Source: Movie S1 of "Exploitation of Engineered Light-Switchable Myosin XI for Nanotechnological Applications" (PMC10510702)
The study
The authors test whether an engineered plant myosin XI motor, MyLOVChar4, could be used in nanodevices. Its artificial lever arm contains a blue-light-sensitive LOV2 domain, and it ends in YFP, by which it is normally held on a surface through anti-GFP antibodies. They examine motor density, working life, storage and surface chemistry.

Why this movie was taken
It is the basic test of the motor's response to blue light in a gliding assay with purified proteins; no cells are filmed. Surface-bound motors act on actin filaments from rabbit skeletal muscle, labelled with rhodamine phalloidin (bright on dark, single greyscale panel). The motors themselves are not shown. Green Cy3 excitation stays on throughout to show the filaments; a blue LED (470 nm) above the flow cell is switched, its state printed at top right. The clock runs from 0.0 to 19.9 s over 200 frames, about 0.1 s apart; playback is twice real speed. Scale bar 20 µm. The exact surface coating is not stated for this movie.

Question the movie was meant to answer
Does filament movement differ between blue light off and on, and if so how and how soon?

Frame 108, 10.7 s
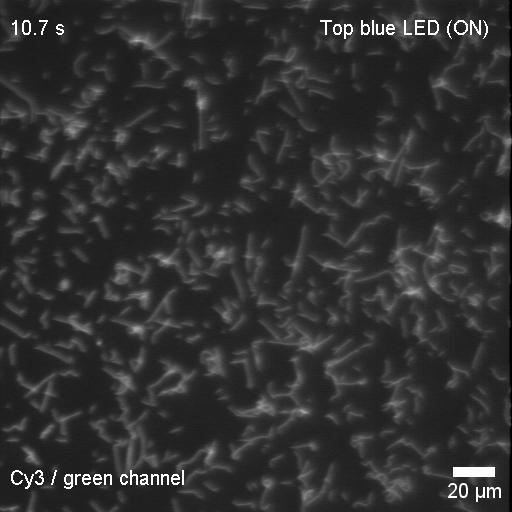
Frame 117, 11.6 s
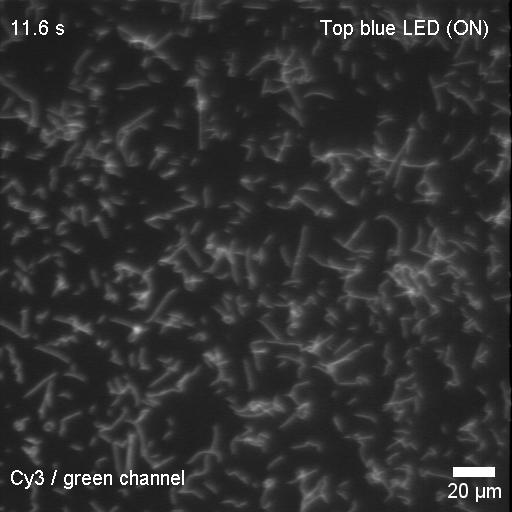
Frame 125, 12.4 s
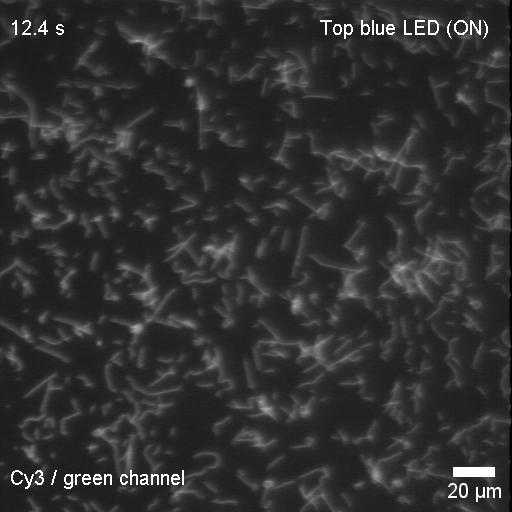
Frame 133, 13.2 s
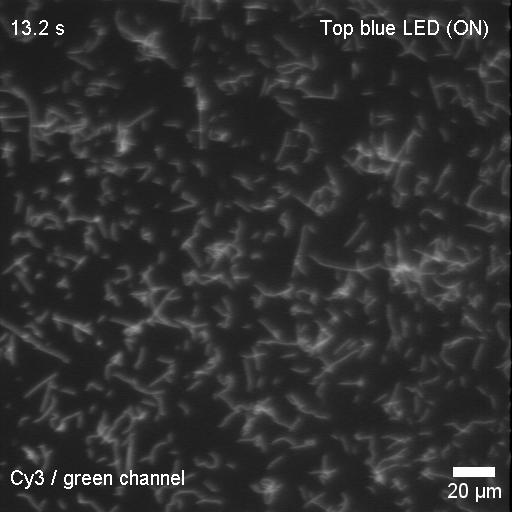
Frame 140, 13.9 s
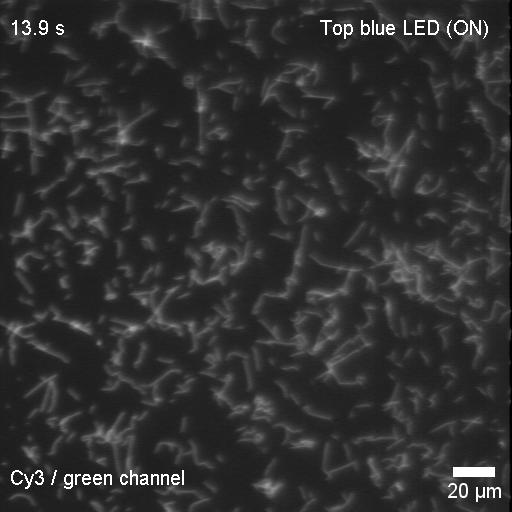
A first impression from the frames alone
Speed climbs smoothly over seconds after an almost immediate onset. Seen in the frames and measured in the notes: movement quickens within 0.2-0.3 s, doubles by about 1.5 s, and nears a plateau at about 2.6 times the dark pace by three seconds. Known from other work: LOV2's helix change takes well under a millisecond, so it cannot set this pace. Inference: photon-limited conversion of the motors, or slow unconverted motors dragging on each filament, would give a graded rise. Warming by the LED could also rise over seconds. If drag matters, long filaments, which touch many motors, should accelerate smoothly, while short ones should show more step-like and variable changes.

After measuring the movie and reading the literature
Blue light speeds actin gliding over seconds
In this one movie, when the blue lamp comes on the actin filaments begin to speed up within about half a second but take nearly 3 s to approach a pace about 2.6 times faster, a slowness that a dim lamp switching the motors gradually could explain but that was not tested.

The cause of the slow rise cannot be settled from this paper's movies: lamp power was not varied, no light-insensitive motor was filmed, no temperature was recorded, and there is one switching event in one movie. The other two movies have constant blue light.

The rise itself is real. The lamp marks itself as a background jump across frames 100-102, so light arrived as a step at about 9.94 s. Gliding pace was flat just before, then reached a tenth of its rise at 0.36 s, half at 1.26 s, twice the dark pace at 1.56 s and 90% at 2.86 s, towards 2.61 times the dark pace. The measurement recovers dark frames played 2 and 3 times faster and shows an artificial step as a step. All 16 image tiles speed up, and all 16 are still climbing after the first second; 15 of 17 filaments followed across the switch are faster after it. Two points narrow the first reader's wording: in the first half second only 12 of 16 tiles exceed their own dark pace, the top row starting late, and 10 of 16 tiles are faster late than at 3-5.5 s, so 'almost immediate' and 'plateau' are approximate.

The likeliest cause, inferred, is the light dose. Methods give 1.3-5.0 mW/cm2. Photon doses measured for LOV2 fusions in cells (PMC7547724) predict about 0.6-4 s at the brighter value, which spans the observed 0.9-1.8 s. Against it, textbook LOV2 values predict 3.7-6.7 s there, and 14-25 s at the dimmer value, and the lamp distance in this movie is unknown.

Drag from unconverted motors stays open. A drag curve beats a plain exponential, and simulations favoured the true curve in 9 of 10 runs by tiny margins, but a simple 0.2 s delay fits nearly as well. The proposed length test was run and failed to resolve anything. Single tracks are too noisy to class as smooth or stepped. Warming is implausible at this power, by inference. Release of stuck filaments adds a little.

The paper says the rate 'increases within seconds', citing earlier work, and plots steady off and on speeds with the same 2.6-fold change (Fig. 4; also Figs 2 and 5); I found no time course. What is left as new is that curve for one movie, and the unread earlier motor papers may already hold it. The deciding test is LED power: photon limitation predicts rise time inversely proportional to it.

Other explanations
1. Drag from unconverted motors added to photon limitation (about 30% as a real contributor). For: fitted lag 0.20 s (0.10-0.31); the drag curve beats the plain exponential on the real data (residual 0.138 v 0.293) and in 97% of tile bootstraps. In simulations the better-fitting of these two curves named the true one in 9 of 10 runs, by margins of a few per cent and on overlapping, not independent, dark frames. Against: a plain exponential with a delay fits almost as well (0.174; 0.068 v 0.065 in the short window), and the top-row tiles' late start could itself make the lag.
2. Filament length, the first reader's test: run, unresolved. Tau 2.3, 2.1, 1.5 s for short, middle, long; intervals 1.2-4.8, 0.65-10, 0.8-4.0 s. No smooth-versus-step difference was shown.
3. Switched and unswitched filaments mixed, versus all scaled: KS 0.069 v 0.077, not separable.
4. Warming by LED: below 3%. A 2.6-fold rise would need about 10 degrees or more, implausible at 1-5 mW/cm2 in 3 s (inference; no temperature measured).
5. Release of stuck filaments: minor. Share under 0.7 um/s falls 0.32 to 0.18, while moving-filament median rises 2.2 to 6.2 um/s.
6. Lamp ramp, camera lag or estimator smoothing: excluded beyond 0.1-0.2 s.

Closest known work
PMC10510702 (source, opened): same movie; says the rise takes seconds and plots the same steady fold change. Left as new: only the time course (half-rise about 1.3 s, 90% about 2.9 s).
PMC7547724 (opened): nearest independent paper. LOV2 conversion follows photon dose, half-switching in about 1.3 s under its flashes; in cells, not myosin gliding.
PMC5524339 (opened in part): actin on fixed mixtures of normal and near-immotile myosin II moves intermittently and stops as the slow share grows; at low share, moving phases are faster, not slower, so it is mixed support for a drag model.
PMC12564213 (opened at keywords): reference-list hits only.
References 32 and 33 of the source probably report switching kinetics; two title searches did not find them openly, so they were not read and may already hold this curve.

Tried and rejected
Rise time by filament length: intervals too wide. Rise time by position: drag tau 0.76-2.98 s over 12 tiles, one with no finite exponential time; blue leak nearly uniform (3.0-4.2 levels), so no local dose test. Single filaments across the switch: 15 of 17 speed up, but tracks are too noisy to class as smooth or stepped: 602 and 637 look graded, 527 jumps early. Mixture versus scaling: no separation. Curve-shape simulations: right sign in 9 of 10, tiny margins; my first report understated this. Start-of-movie rise in S2 and S3: none, not a valid control.

